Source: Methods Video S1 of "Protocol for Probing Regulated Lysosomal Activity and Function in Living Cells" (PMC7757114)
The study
A methods paper describing fluorescent probes, added to the culture medium, for measuring lysosomal enzyme activity and pH in cultured living cells, including after growth factor treatment or changes in tumour suppressors.

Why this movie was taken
It is the live-cell example for SiR-Lysosome, a cell-permeable pepstatin A peptide joined to a far-red dye, which binds the active form of the lysosomal protease Cathepsin D. Cells are the human Alexander hepatocellular carcinoma (HCC) line, incubated for 1 h with 1 µM probe. Four labelled panels: top row, HCC -Axin1 (A, A'); bottom row, HCC +Axin1, cells reconstituted with the tumour suppressor Axin1 (B, B'). Left, DIC (transmitted light); right, SiR-Lysosome in red. Widefield Zeiss inverted microscope with Apotome; exposure 500 ms. Stated as one image every 30 s over 30 min, but the file has 29 frames, so the real interval per frame is uncertain. No clock or scale bar is printed.

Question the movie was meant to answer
How is the active Cathepsin D signal distributed in living HCC cells without and with Axin1, and how does it behave over time?

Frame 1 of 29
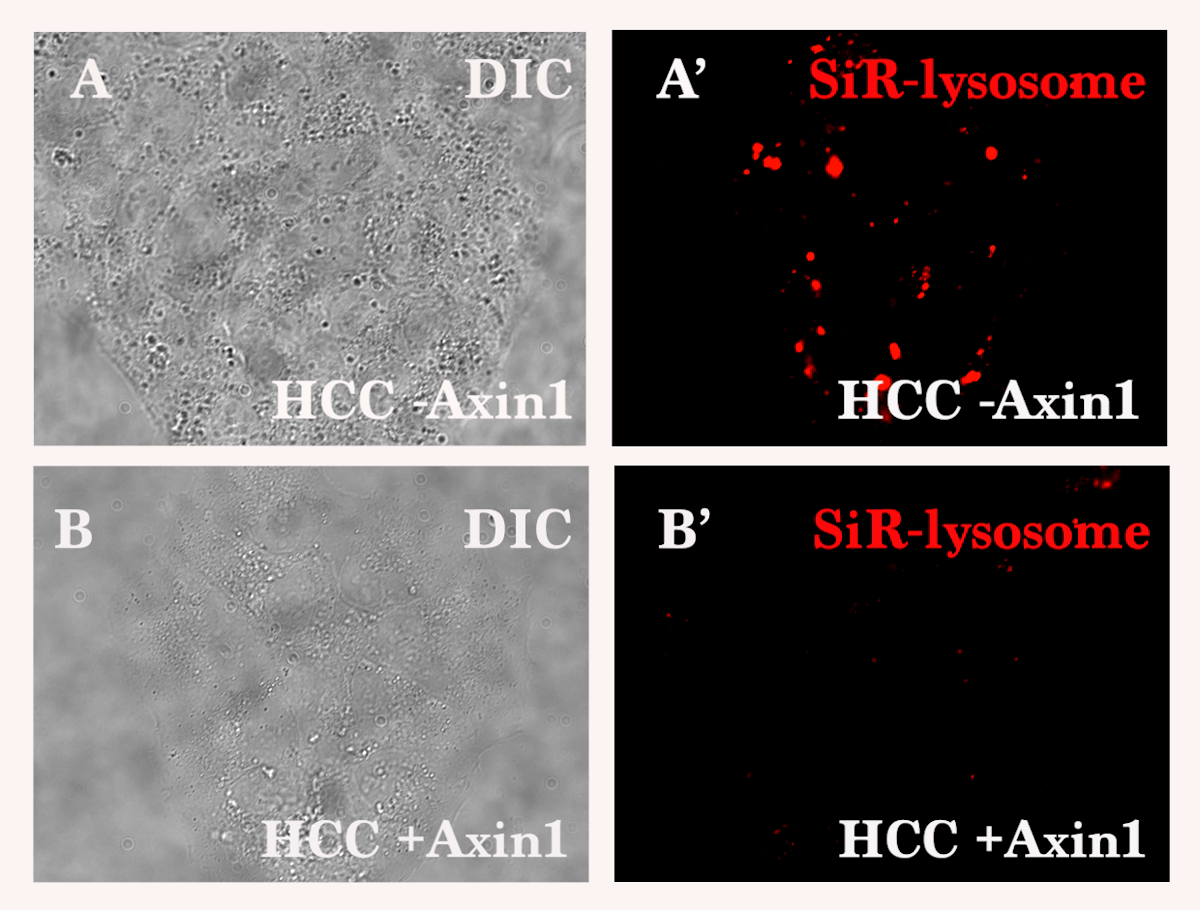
Hepatocellular carcinoma cells digest engulfed and worn-out material in lysosomes, and the experiment asks whether the tumour suppressor Axin1 sets how much active protease these hold. Cathepsin D is made as an inactive precursor, delivered to the endolysosomal system and matured in its acidic lumen. The pepstatin A probe occupies the mature enzyme's active site, so SiR-Lysosome reports where binding-competent Cathepsin D sits, rather than how fast it cuts. Axin1 scaffolds the complex that marks β-catenin for destruction; in other work, Axin mutations increase macropinocytosis (PMC9144176), and inhibiting GSK3, which mimics Wnt, makes lysosomal compartments accumulate (PMC11139033).

After the hour of loading, the two populations already differ. Without Axin1, about fifty labelled bodies are visible, from fine puncta to large blobs that are probably enlarged endolysosomes or unresolved clusters, although the cells along the left side carry almost none. With Axin1, about a dozen faint puncta appear, plus a brighter group at one edge of the field that seems to lie beyond the focused cells. One central punctum there sits over a dust ring that both fields share, so it is probably not a lysosome. The same speck is also dimmer in the reconstituted field, so detection may exaggerate this first contrast. The cytoplasm looks less densely vesicular with Axin1, but that transmitted-light image has lower contrast. In both, visible vesicles far outnumber labelled ones, so many are probably lipid droplets, macropinosomes or endosomes with little active enzyme. Lower probe uptake could also contribute, and each condition is one field.

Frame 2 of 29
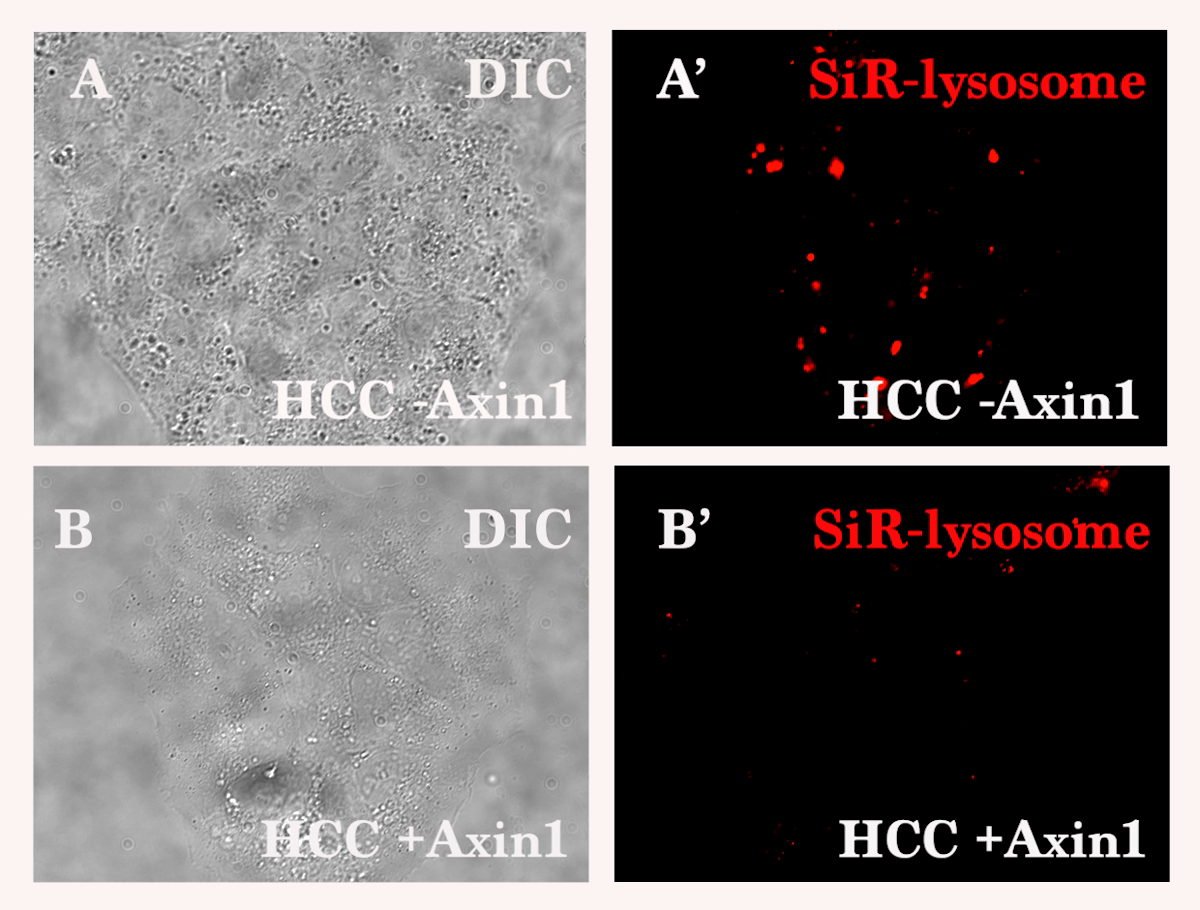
A loose cell or fragment probably passes over the Axin1-reconstituted population. One cell's smooth, probably nuclear region darkens strongly within a frame, but the fine vesicles under the shading stay where they were, as they do in unshaded neighbours. Early rounding or blebbing would be expected to displace them, so a real shape change is less likely, though one frame cannot exclude it. SiR-Lysosome shows no matching burst there.

The lysosomal contrast between populations persists but narrows. Without Axin1, the displayed label falls by about a third: the largest bodies stay nearly in place while a row of small puncta mid-field thins to a few spots. With Axin1, most puncta brighten and the group at the field edge nearly doubles. A speck over the same dust ring in both fields dims in one and brightens in the other in the same way, so these opposite steps are mostly changes in detection and say little about enzyme activity or lysosome movement.

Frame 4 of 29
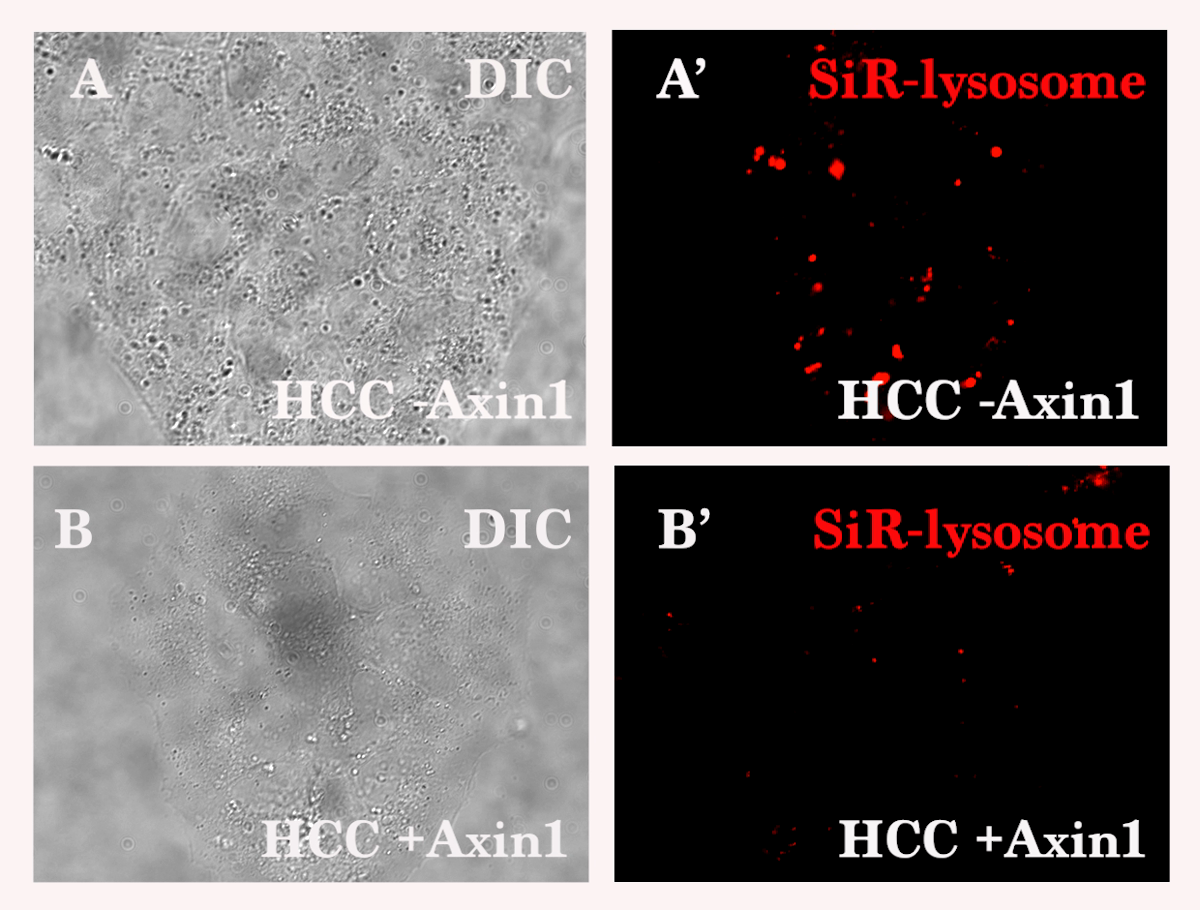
The Axin1-reconstituted cells keep their shape while material drifts over them: the strongly shaded cell has its flat, vesicle-filled appearance back by the next frame, a weaker shadow then lies over a neighbour, and finally a broad, blurred patch covers the central cells, whose vesicles stay visible through it. A loose cell or fragment above the layer fits this best, though brief surface bulging in neighbouring cells remains possible. SiR-Lysosome does not follow the shading.

Without Axin1, large labelled bodies persist while shifting slightly and changing outline. One near the lower left cells lengthens and a central group spreads into a short chain, as expected of lysosomes being jostled or tethered, perhaps with motor-driven tugging. A clump of refractile vesicles at the left edge also rearranges without detectable SiR-Lysosome, so moving vesicles need not hold much active Cathepsin D. With Axin1, the label stays sparse. Five specks that do not move at all lie at the same places in both fields, over dust rings, so they are not lysosomes; the remaining puncta there shift only slightly.

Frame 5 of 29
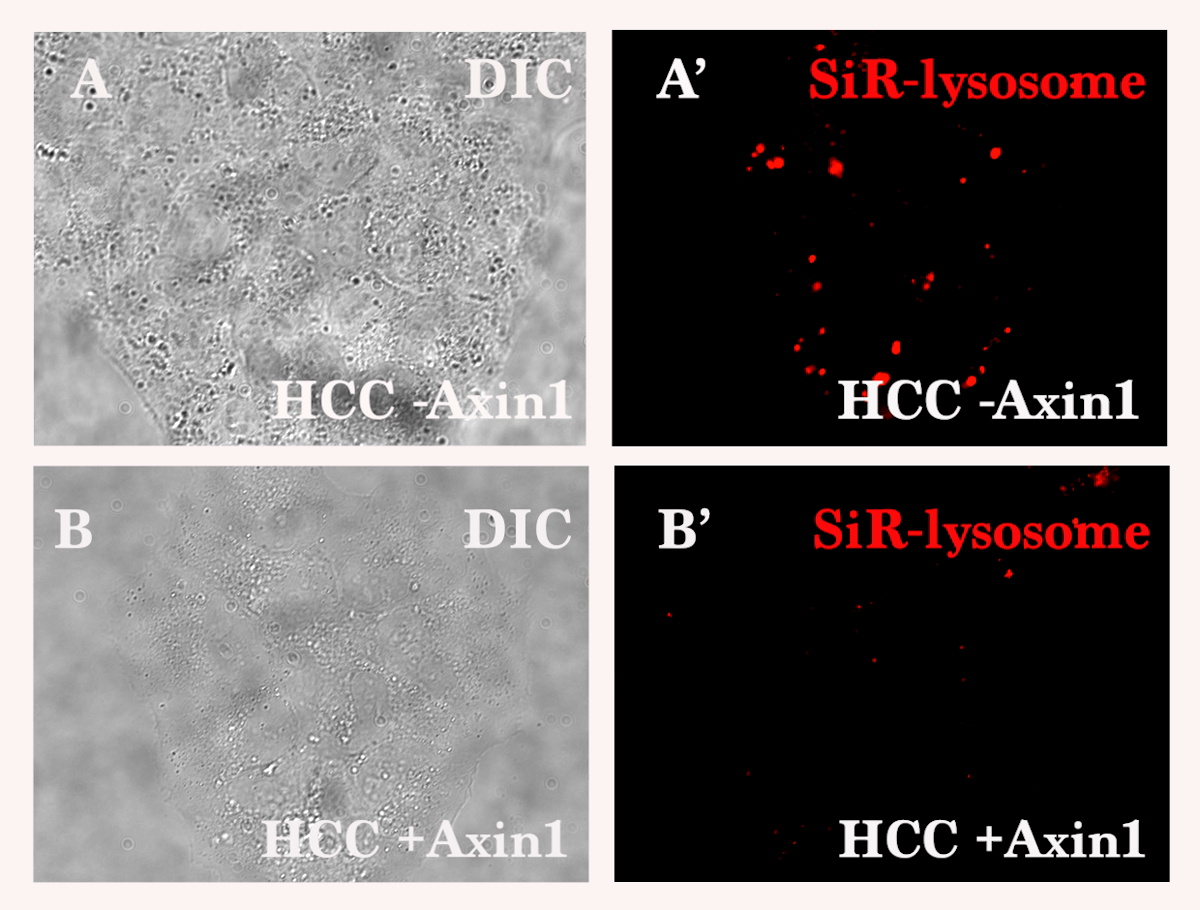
Lysosomes in the cells without Axin1 keep regrouping over short distances, while the population's overall label holds steady. The body that had lengthened near the lower left is now a pair of smaller spots, and the central chain has drawn into a tighter cluster. Two adjoining lysosomes shifting apart would explain the pair, although fission of one elongated organelle is possible. A few small puncta are displaced slightly, probably by brief motor-driven runs or cytoplasmic jostling, while the large bodies remain in place, as expected if their size or tethering restrains them.

With Axin1, puncta stay sparse and mostly fixed; one small group near the upper right becomes more compact, so organelles there also move.

The shading has cleared from the central Axin1 cells, revealing intact vesicles and smooth, probably nuclear regions, while a similar shadow now crosses the lower cells lacking Axin1. This strengthens the reading of material drifting overhead and argues against an Axin1-specific shape change.

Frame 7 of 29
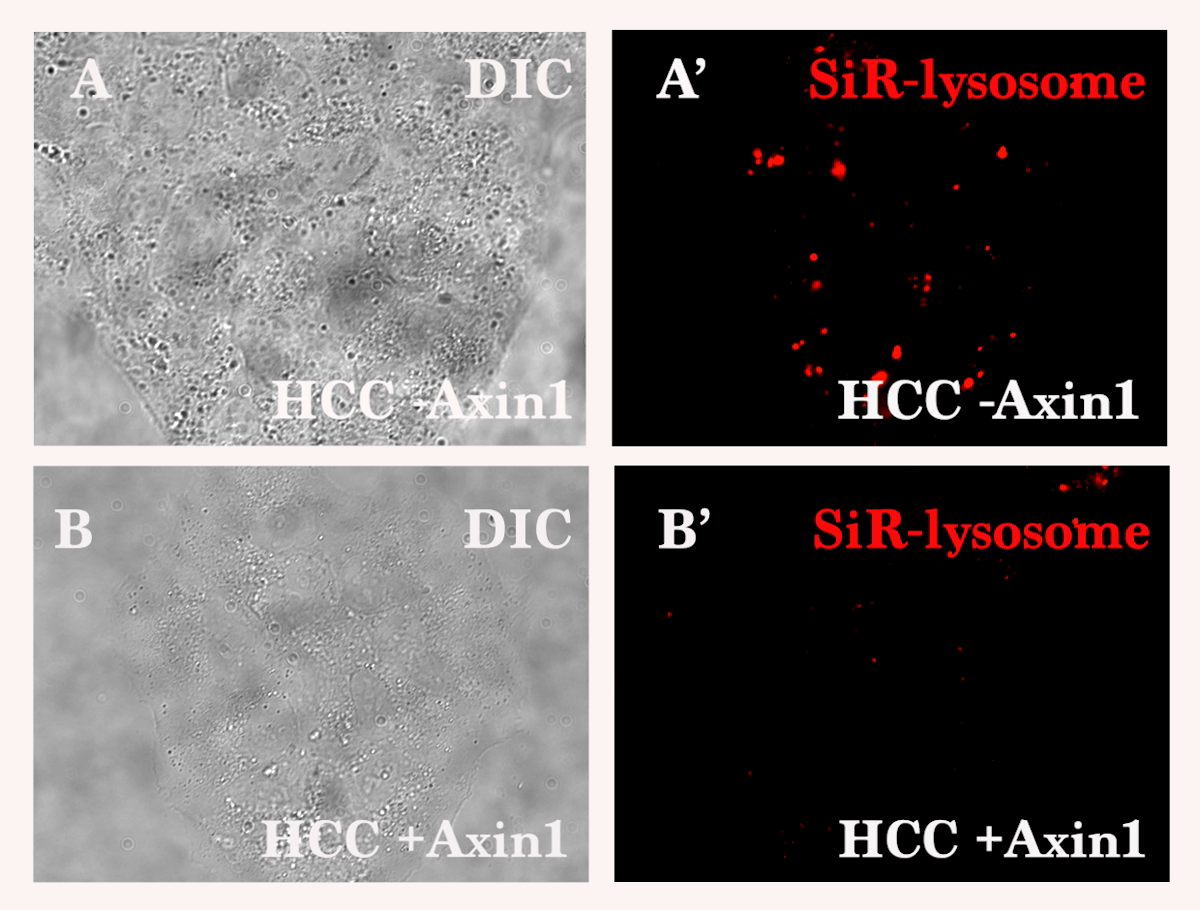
Individual lysosomes in the cells without Axin1 now travel on separate courses. Near the upper right, a large labelled body creeps outward over two successive frames while a small punctum beside it moves the opposite way, widening the gap. Opposed movement of close neighbours argues against stage drift and fits motor-driven transport along microtubules, on which lysosomes are known to run both ways (PMC9452499), although cytoplasmic flow could contribute. The central cluster loosens again into a short column of spots, so its earlier tightening was reversible regrouping rather than lasting fusion. Most other large bodies barely move.

In the Axin1 cells, the group that had become compact at the upper right splits into a dimmer pair and then into faint specks over two frames. In the first of these frames most other puncta brighten, so its fall is its own, probably a change of depth or dispersal, though local probe loss is possible. In the second, nearly all puncta and the immobile specks dim together, so that part of the fall is detection. The group at the field edge resolves into separate spots.

The shadow over the cells lacking Axin1 clears and then reappears farther up, as drifting material would, while SiR-Lysosome remains largely unchanged.

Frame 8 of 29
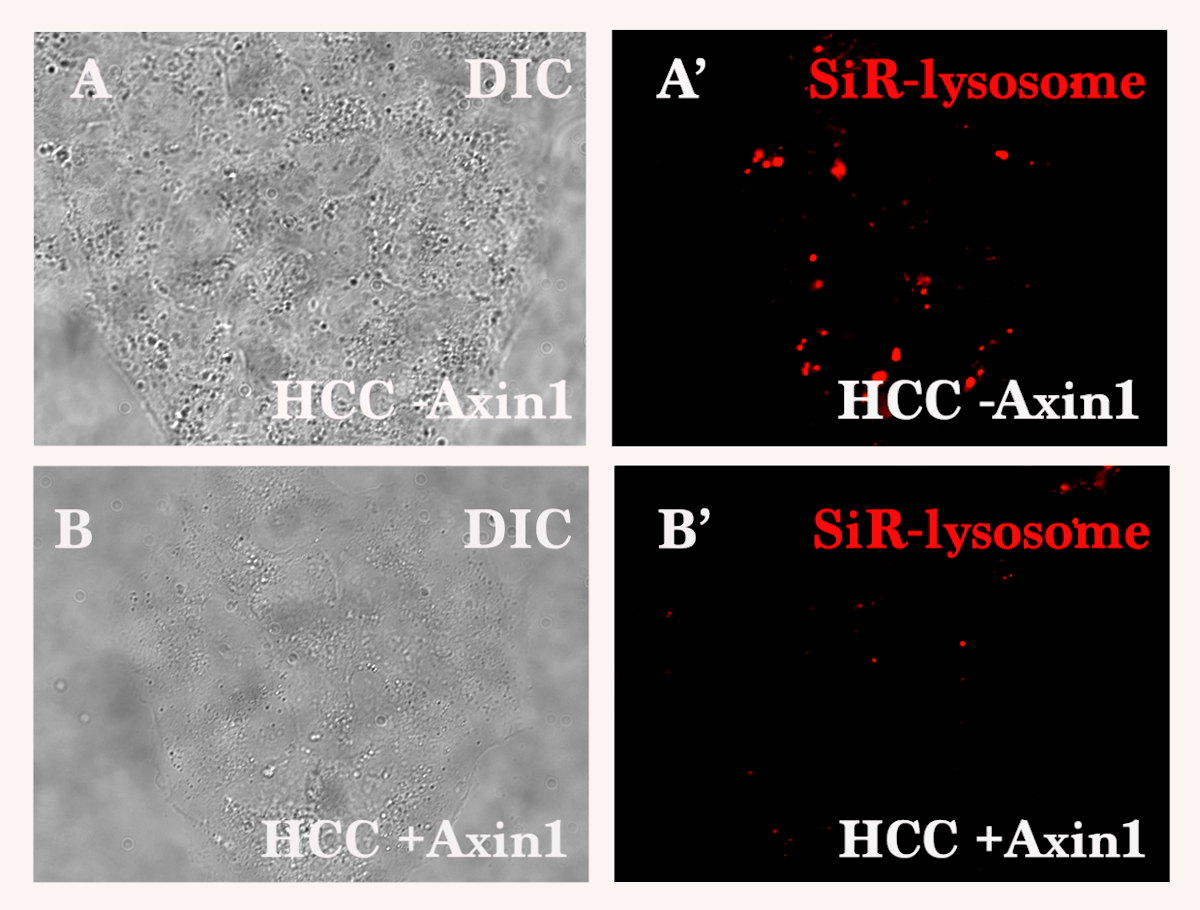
Lysosomes in the Axin1-reconstituted cells brighten together in this frame, which reflects detection more than enzyme. One punctum right of centre becomes the brightest moving spot, but most others also gain, and the immobile specks over dust rings rise by about half. The punctum's slightly larger gain leaves room for a small change in depth, yet nothing shows fusion or fresh probe binding. It still marks a lysosome with detectable active Cathepsin D in a population where such organelles are few. The upper-right specks partly recover as a small pair in step with this general rise. The group at the field edge does not follow: it dims and turns more diffuse, so its members probably spread or left focus.

Without Axin1, the large upper-right body elongates sideways and a small punctum beside it becomes clearer, while another punctum nearby disappears. A deforming endolysosome or two unresolved organelles sliding apart could produce the new outline. Most large bodies stay put, so the population contrast holds. The overhead shadow has cleared from these cells, exposing intact, vesicle-filled cytoplasm.

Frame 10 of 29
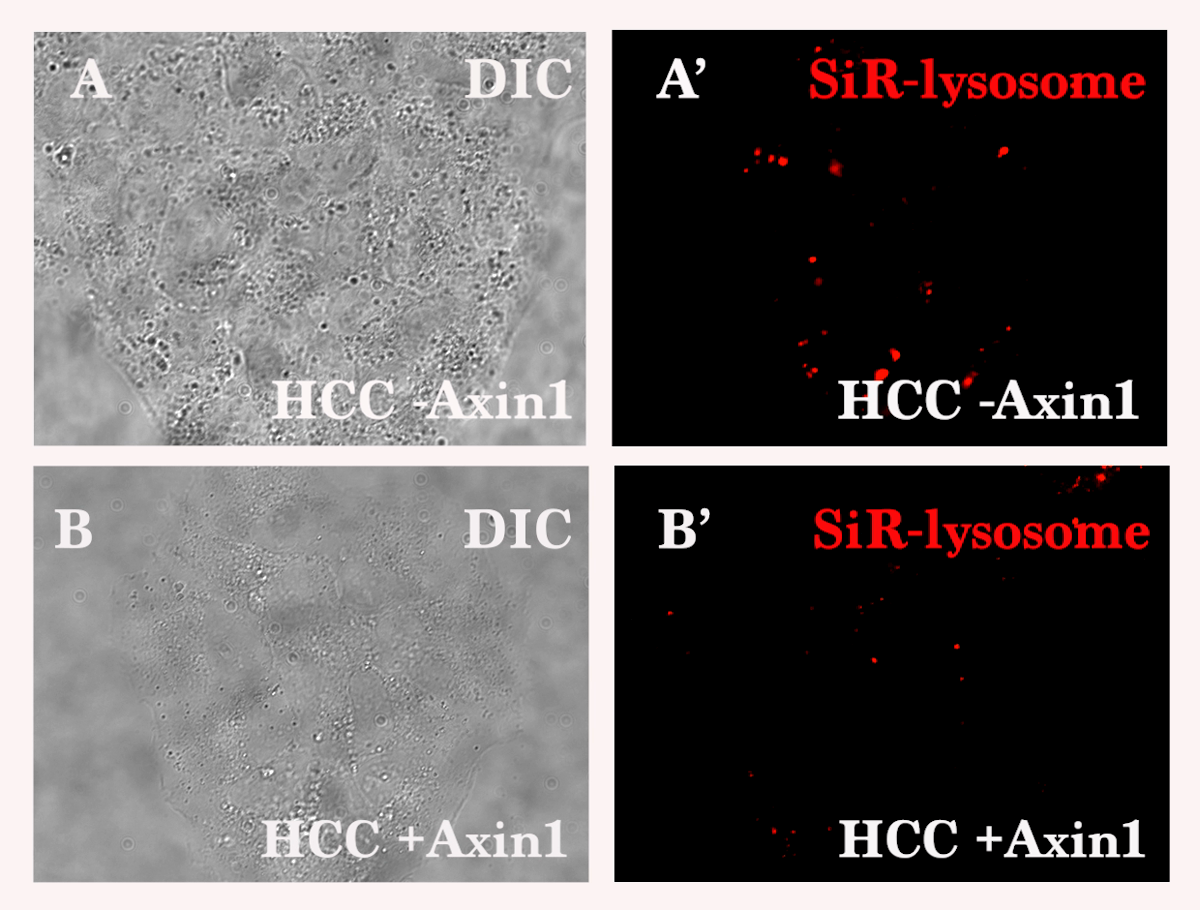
Lysosomes in the cells without Axin1 separate locally before the whole population appears to lose label in one step. The upper-left group has already opened into a row of spots when, in the latest frame, the displayed SiR-Lysosome halves: a large body beside the row fades and many small puncta vanish. Every measurable spot dims, including the immobile specks over dust rings, while the cells' vesicles stay as sharp as before. A drop in detection explains this better than a focus shift, and no sudden loss of enzyme activity is needed. The row's separation at full brightness still supports unresolved clusters for part of the earlier "large endolysosomes".

With Axin1, the label does not fall in parallel. The bright punctum right of centre first gains a close neighbour, then a single spot remains slightly to one side. It may be a short organelle movement, or one lysosome leaving focus as another enters. The field-edge group sharpens again.

A shadow beyond the Axin1 cells' margin next lies over the cells and then clears, which again favours drifting material.

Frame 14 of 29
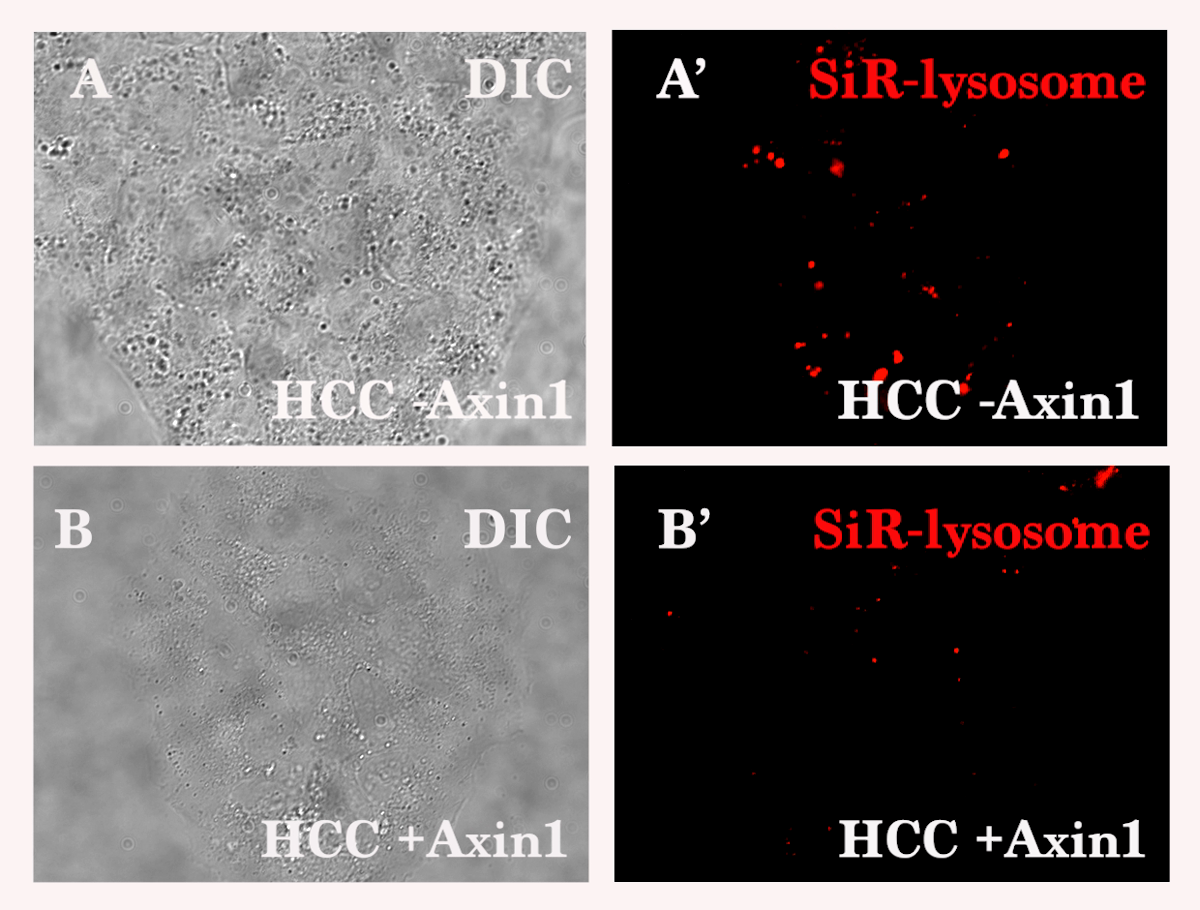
Lysosomes in the cells lacking Axin1 had kept their active Cathepsin D through the earlier dimming: the faded large body near the upper left and many small puncta return in the very next frame, then dim gradually by about a third. In the same frame almost every punctum in the Axin1-reconstituted cells also brightens, showing faint groups near the left margin and above centre that soon fade. The immobile specks in both fields rise and fall in the same way, so these swings report detection, not enzyme maturation or loss.

Beneath them, real rearrangement continues. Without Axin1, the upper-left row stays as three distinct spots even when bright, which strengthens the view that some large blobs were clusters. The central group changes from a compact body to a short, slanting chain, continuing its reversible regrouping, while most large bodies hold their positions.

With Axin1, labelled lysosomes remain few. The brightest spot near the lower margin fades out more completely than its neighbours, the upper-right pair is visible again, and the field-edge group condenses into one bright, elongated body only in the last frame, as other puncta dim slightly. Clustering or overlap in depth could explain that; fusion remains unproven. The contrast between populations persists.

